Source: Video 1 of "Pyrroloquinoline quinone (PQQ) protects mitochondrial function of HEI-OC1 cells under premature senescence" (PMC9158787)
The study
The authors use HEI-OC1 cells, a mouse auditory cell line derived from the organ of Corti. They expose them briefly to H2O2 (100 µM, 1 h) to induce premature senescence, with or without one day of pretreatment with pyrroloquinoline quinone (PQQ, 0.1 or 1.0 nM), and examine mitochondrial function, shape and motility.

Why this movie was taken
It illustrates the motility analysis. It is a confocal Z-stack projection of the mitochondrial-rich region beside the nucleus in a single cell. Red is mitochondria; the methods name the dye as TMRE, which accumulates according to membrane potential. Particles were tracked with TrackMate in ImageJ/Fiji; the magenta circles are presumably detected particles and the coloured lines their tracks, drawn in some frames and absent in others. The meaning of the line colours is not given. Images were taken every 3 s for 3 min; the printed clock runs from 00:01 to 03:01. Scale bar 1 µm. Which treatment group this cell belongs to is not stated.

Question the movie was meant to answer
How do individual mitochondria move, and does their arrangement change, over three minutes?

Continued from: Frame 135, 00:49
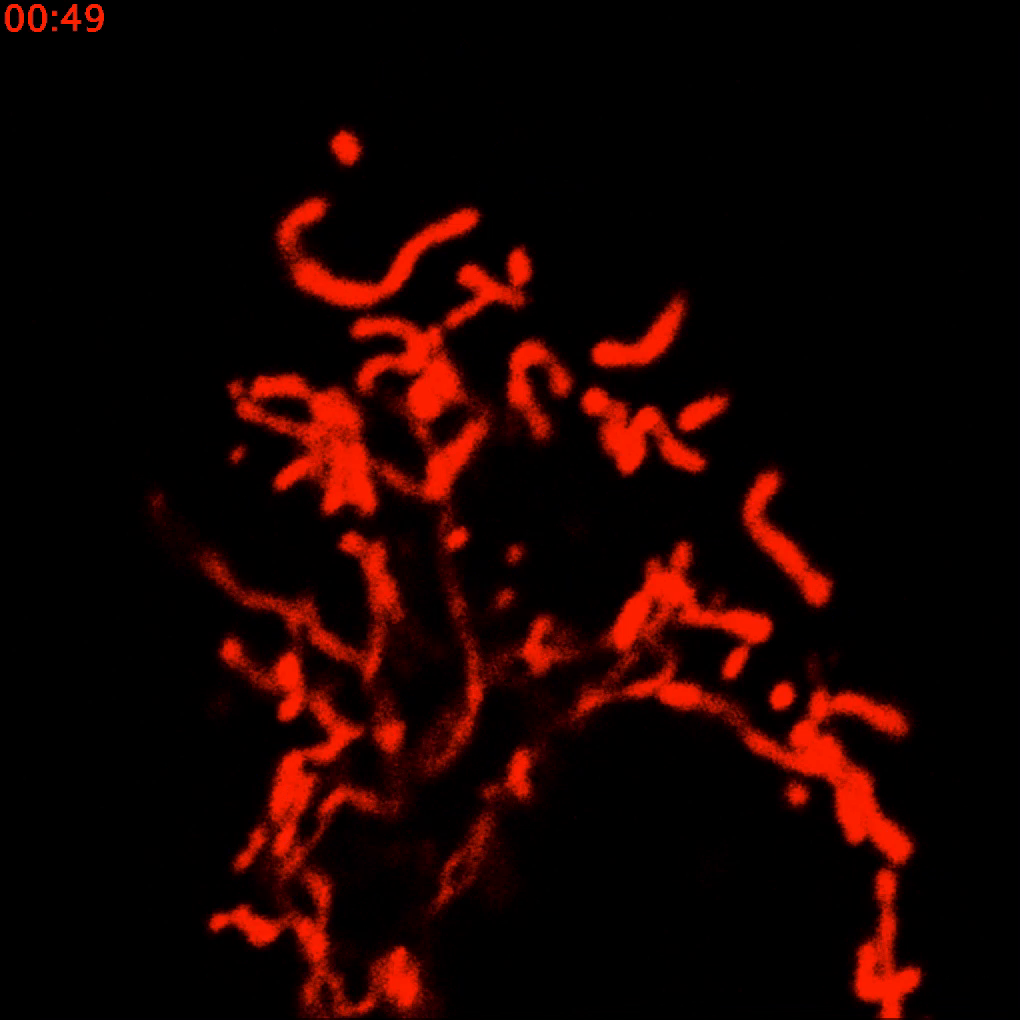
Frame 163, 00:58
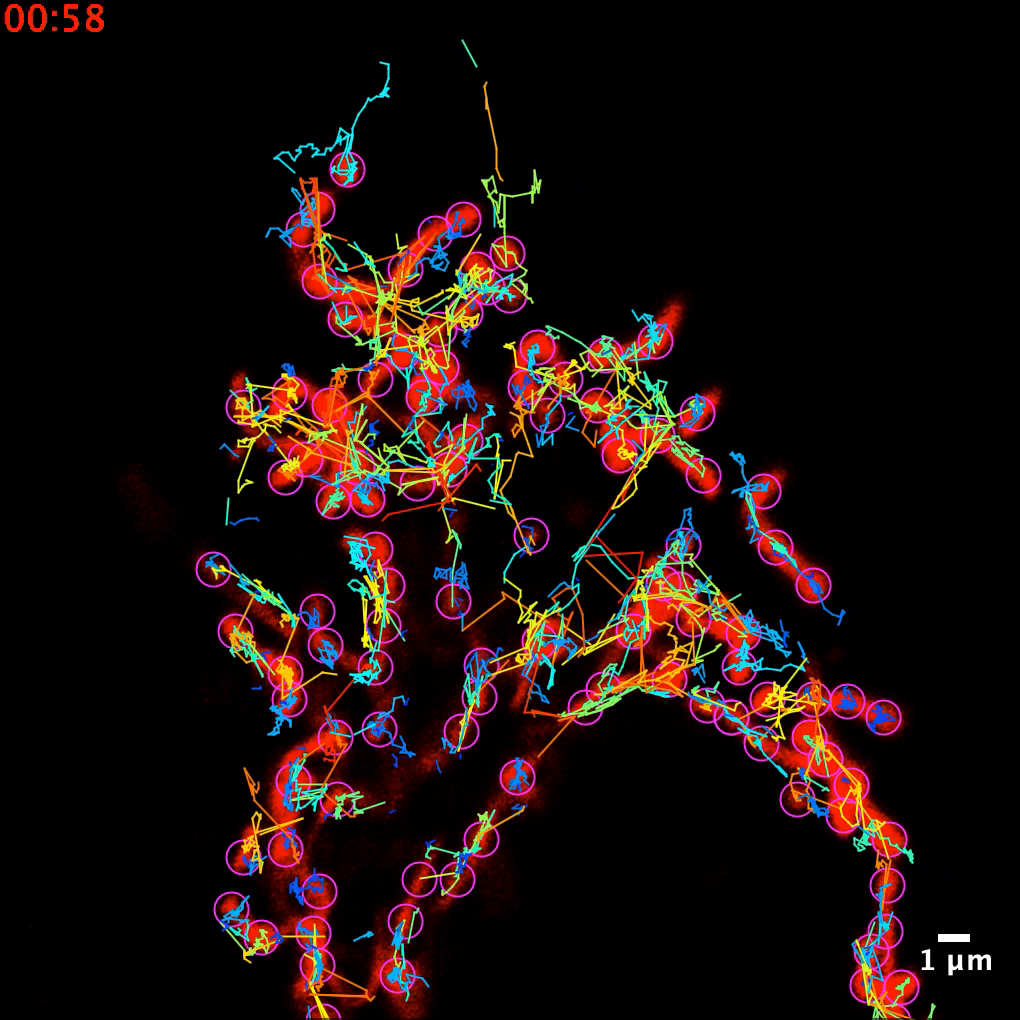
A small body in the interior, just inside the cluster beside a long, thin tubule, barely moves until 00:52, then shifts about 1.2 µm along the tubule in the three seconds to 00:55. At nearly 0.4 µm/s this would suit a motor on a microtubule running alongside. It is not followed further: by 00:58 the bright body is gone, and only a dimmer widening marks a place where the tubule had been thickened before. It may have merged, left focus or joined the tubule.

The isolated mitochondrion steps about 0.6 µm further toward the cluster by 00:52, then stays within about 0.3 µm. Its outward run has now been largely undone, which fits either opposing motors or recoil from a tether.

The arm's outer rod remains anchored, and the S-shaped mitochondrion stays continuous to 00:58. The oval that had parted from the hooked tubule touches it again by 00:52, so that division was reversed or never complete. Of the paired small bodies, one drifts about 0.8 µm toward the hairpin and the other is lost after 00:52.

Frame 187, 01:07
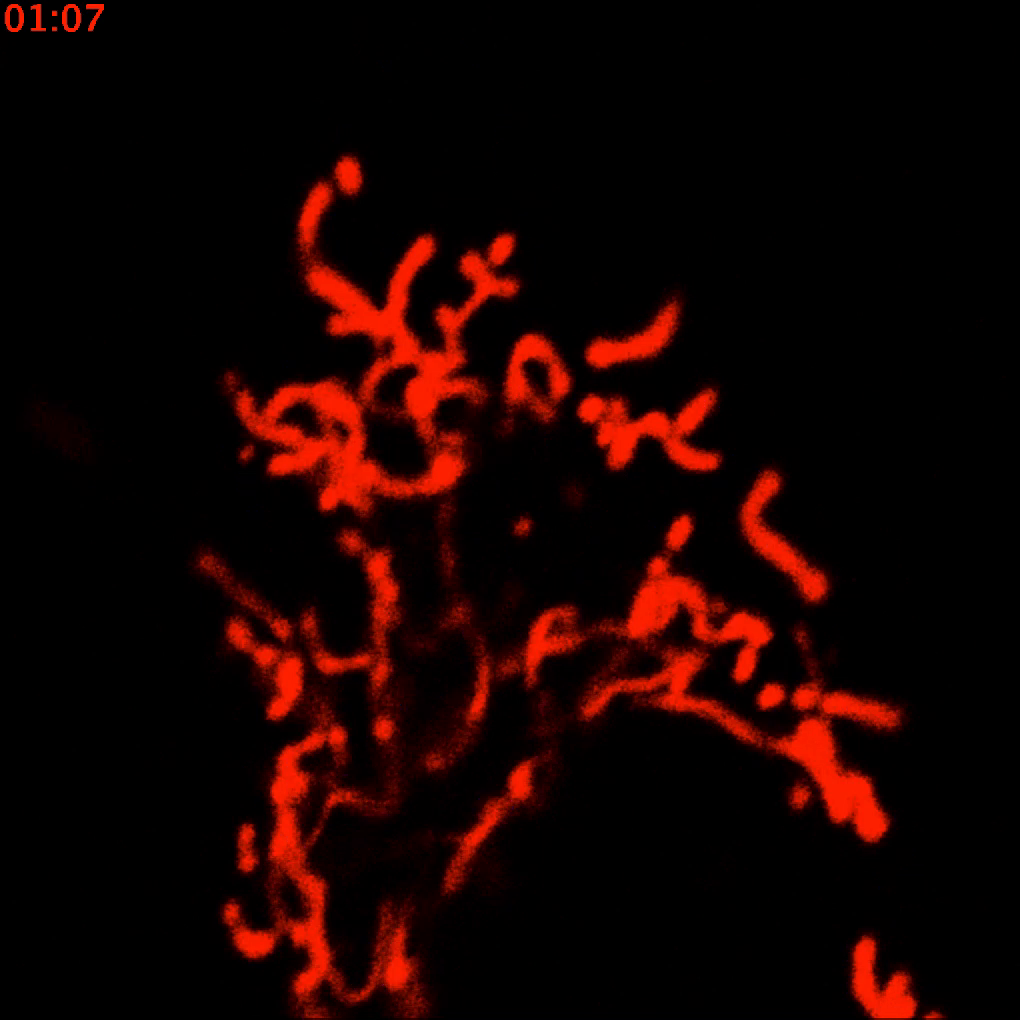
Two mitochondria change shape abruptly while most stay anchored. Along the arm's far stretch, a thin, beaded mitochondrion narrows at 00:58 and breaks by 01:01; its free stub then draws back about 2 µm by 01:04, leaving a dark gap of nearly 3 µm. Break followed by recoil suggests division or rupture of a tubule under tension. In other cells, pulling force can draw out thin tubules that then disconnect (PMC10998583). A tilt out of focus would not explain the break so well, but cannot be excluded.

In the outer cluster, the S-shaped mitochondrion keeps its smooth curve until 01:04. By 01:07 its limb nearest the forked tubule has swung and shortened, moving its tip roughly 1.7 µm, and its bend has met the tubules beneath in a branched hub. A new junction or an overlap could look like this.

The hairpin between the cluster's groups has curled almost back into a ring. The interior body does not reappear; only a faint widening remains on its tubule. The isolated mitochondrion shifts about 0.2 µm and nearly touches a curved limb's tip.

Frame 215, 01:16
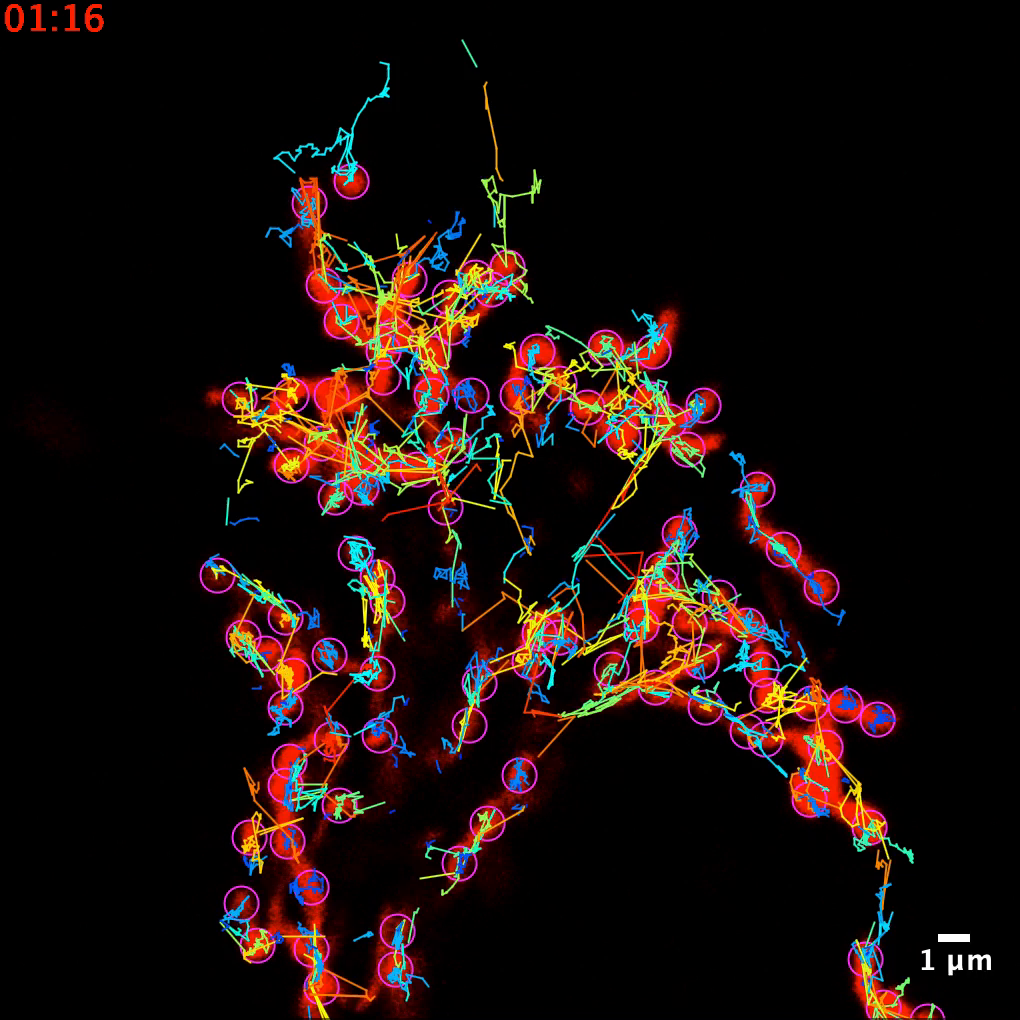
The mitochondria stay anchored, while their free ends keep pulling in, swinging and touching. In the outer cluster, an upright limb shortens by about 1 µm by 01:10 and further by 01:13, then regains roughly half a micrometre by 01:16. The small round mitochondrion at the tip of the forked tubule parts from it at 01:13, then moves inward about 0.7 µm and touches it again by 01:16, another brief contact in a series. Because the isolated body and the arm's outer rod barely shift, this is local rather than whole-cell drift. Elastic recoil or a motor pulling on a tethered organelle could cause it, as could tilting.

The hairpin between the cluster's groups stays curled, its lower ends faint, which argues against constant flipping.

Between cluster and arm, the small dim mitochondrion fades where it lies, clearly visible at 01:07 and almost gone by 01:13. It may have left the imaged depth, or its TMRE may have fallen. One missing organelle is poor evidence for depolarisation when its neighbours stay bright. The dark gap on the arm also persists.

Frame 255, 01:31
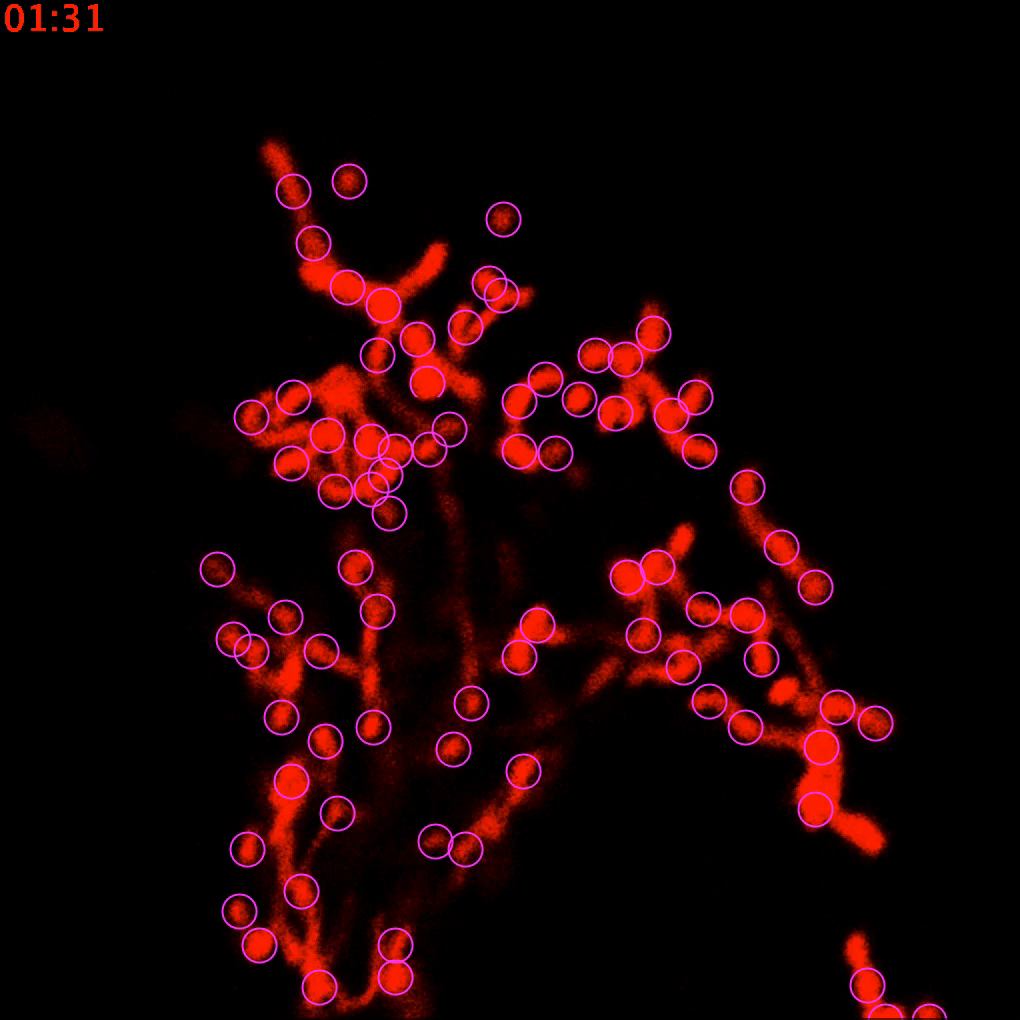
A few mitochondria now break from the anchored pattern. At the cluster's outer edge, the small round mitochondrion that has repeatedly touched the forked tubule leaves it and moves straight outward by about 1 µm in each three-second step, roughly 2.2 µm by 01:22. It then slips back about 0.7 µm, pauses and dims. At nearly 0.4 µm/s, the run would suit a motor, and the slip a reversal or elastic recoil. Because this body was already distinct before, its departure looks more like the end of a docking contact than a new fission.

The outermost limb holds until 01:25, then its tip advances about 1.7 µm by 01:31 while its neck looks thin, as if pulled from an anchored base. The curled hairpin opens into a broad C. A bead from the clump's chain comes free by 01:22 and lies against the C's upper limb by 01:28.

A faint mitochondrion between cluster and arm brightens from 01:22. It lies over 1 µm from the one that faded, so it may be another organelle. The arm's gap persists.

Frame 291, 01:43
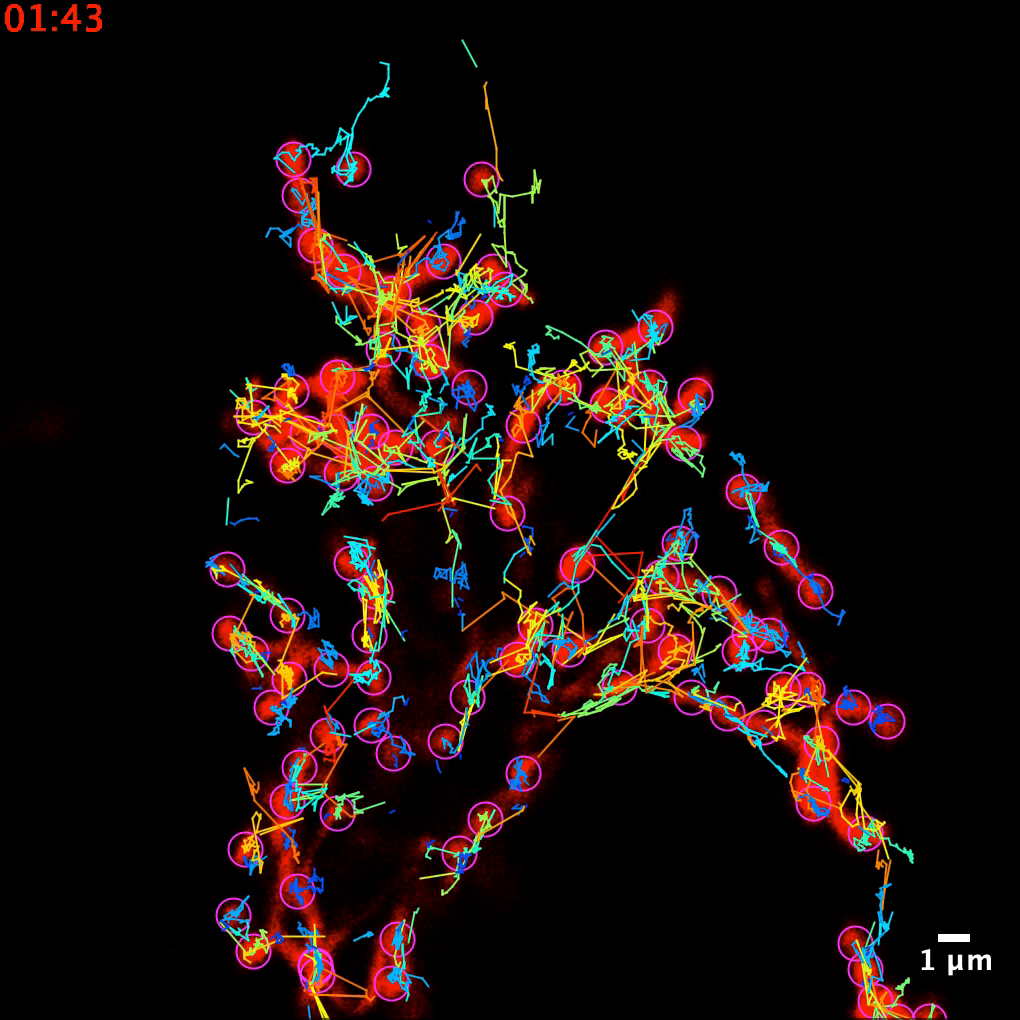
On the arm's inner side, a bright piece of a mitochondrion breaks away from its tubule. It is almost parted at 01:34; a fully dark gap of about 0.6 µm separates it at 01:37 and roughly 1 µm at 01:43. Fission is the likeliest reading, because no neck is visible. The free piece moves outward until 01:37, pauses near 01:40, then turns toward the cell's interior, ending about 1.5 µm from where it began, perhaps pulled by a motor.

Beyond the outer cluster, the dim body pauses until 01:37, then advances about 0.8 µm in each of the next two steps, outward but slightly obliquely. A second run after a pause, at roughly 0.25 µm/s, favours motor transport over simple recoil.

The C-shaped mitochondrion straightens: its lower bend stretches into a hanging tip that gains almost 2 µm, while its dim lower limb fades, perhaps severed or tilted out of focus. Its upper end joins smoothly with the free bead by 01:37, possibly by fusion. The outermost limb has not extended further, its tip swinging toward the isolated body.

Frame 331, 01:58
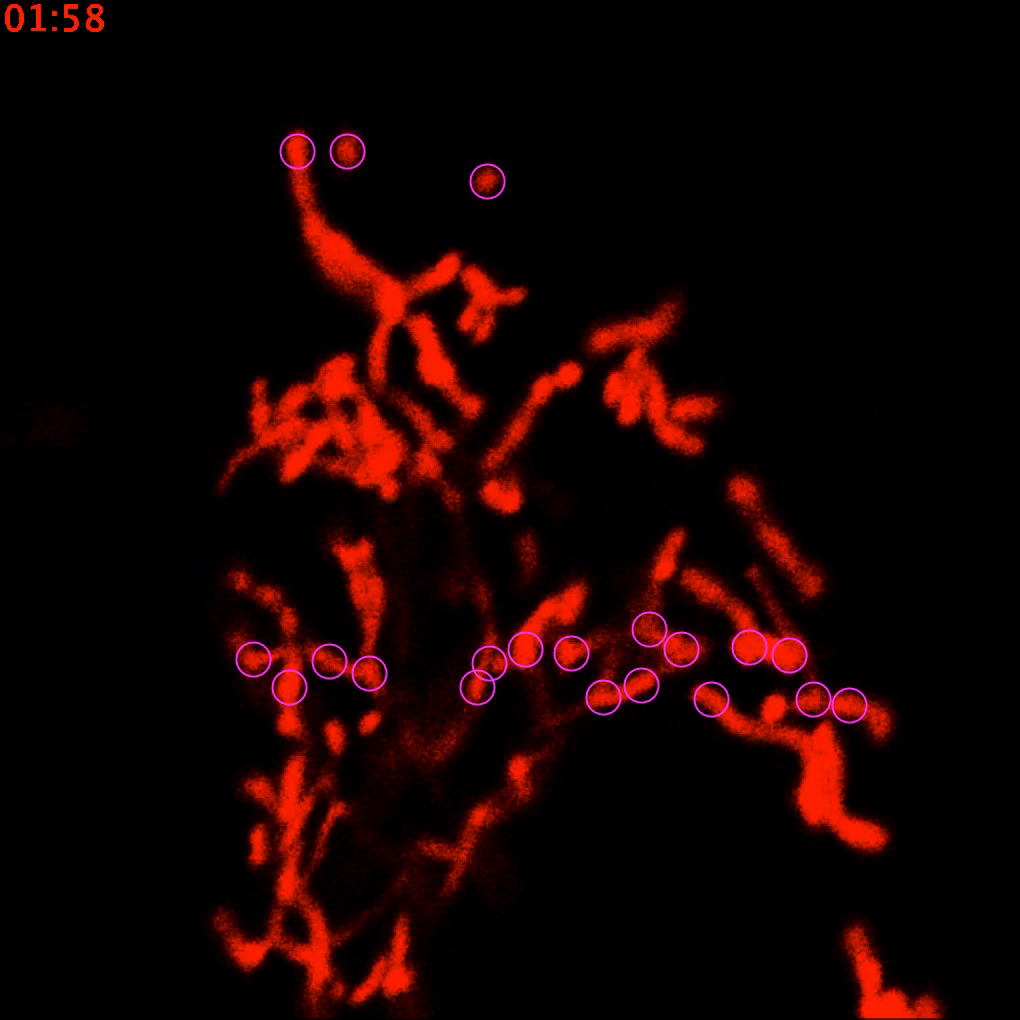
The bright piece that broke from the arm's tubule does not return: it moves on about 0.7 µm into the interior by 01:49, approaches a different mitochondrion and by 01:58 forms one smooth rod with it. The gap behind it stays dark while the junction ahead brightens steadily. This looks like fission followed by fusion with a new partner, a sequence described in other mammalian cells (PMC3359327). Matrix mixing was not tested, so close contact remains possible.

The dim body beyond the cluster stays within about 0.3 µm throughout, so its outward runs end in another pause. This suits a disengaged motor or a re-tethered organelle.

The C-shaped mitochondrion's hanging tip pinches to a dim neck at 01:46, looks joined again at 01:52 to 01:55, and at 01:58 is a compact bulb set off from the straightened rod by a narrow gap. Fission under tension could explain this, as could a neck bending out of focus. The outermost limb now looks continuous with a branched tubule. The isolated body beside it moves about 0.6 µm outward after 01:52.

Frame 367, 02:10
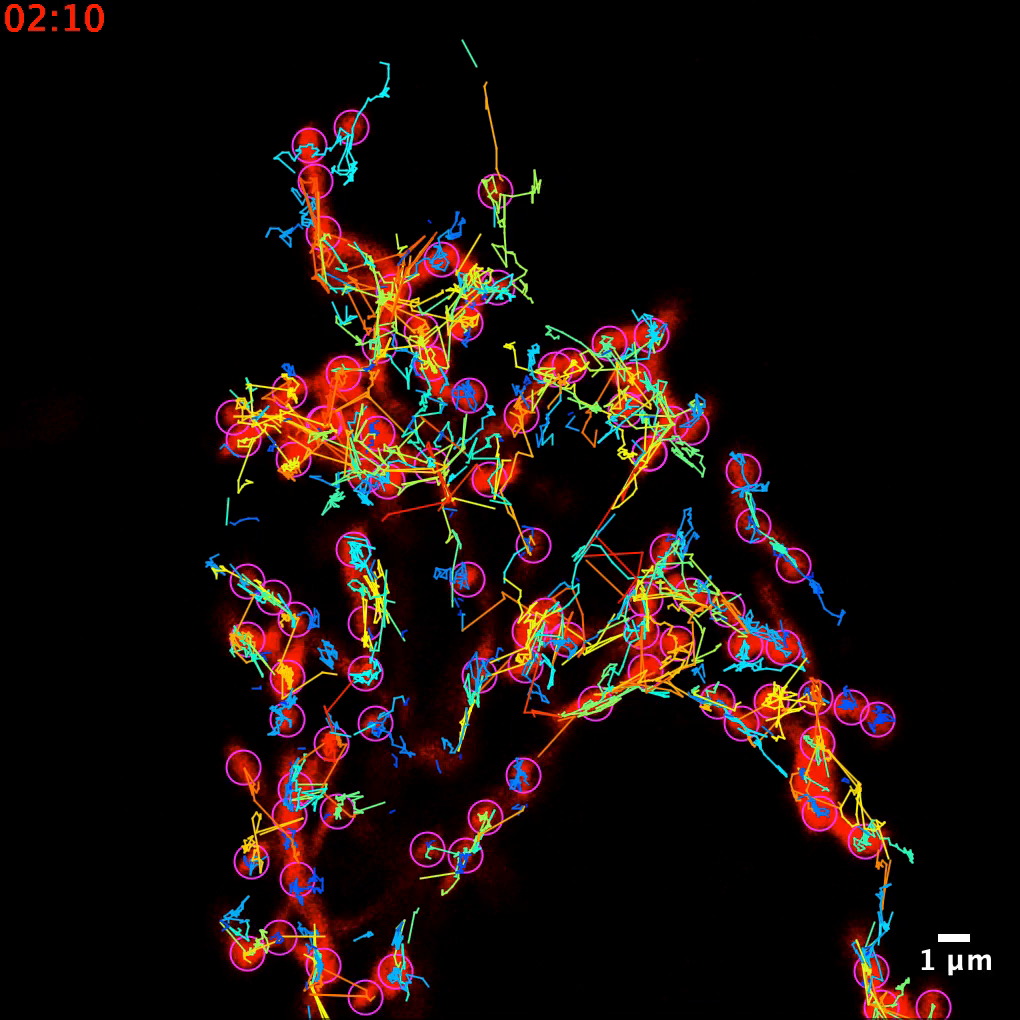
Most of the network remains tethered, but two mitochondria away from the dense cluster start moving again, slowly. The isolated body barely shifts until 02:04, then goes outward by about 0.3 µm in each of the next two steps, roughly 0.1 µm/s. This could be weak motor pulling or drift after a tether loosens. The arm's outer rod resumes creeping along its axis: both ends advance 0.6 to 0.8 µm while its neighbours hold, so the whole organelle is moving, rather than one end flexing or the cell drifting.

The dim body beyond the cluster holds until 02:04, then slips back about 0.4 µm, still without a renewed run.

The bulb below the straightened rod draws back about 0.7 µm toward the cluster. At 02:04 a faint tail still reaches from it toward the rod's end; by 02:10 it is a short rod lying crosswise with a gap between them. A thin neck that finally gave way would fit, though faint signal in the gap leaves a thread possible.

On the arm's inner side, the newly joined piece stays with its partner as the two fold together.

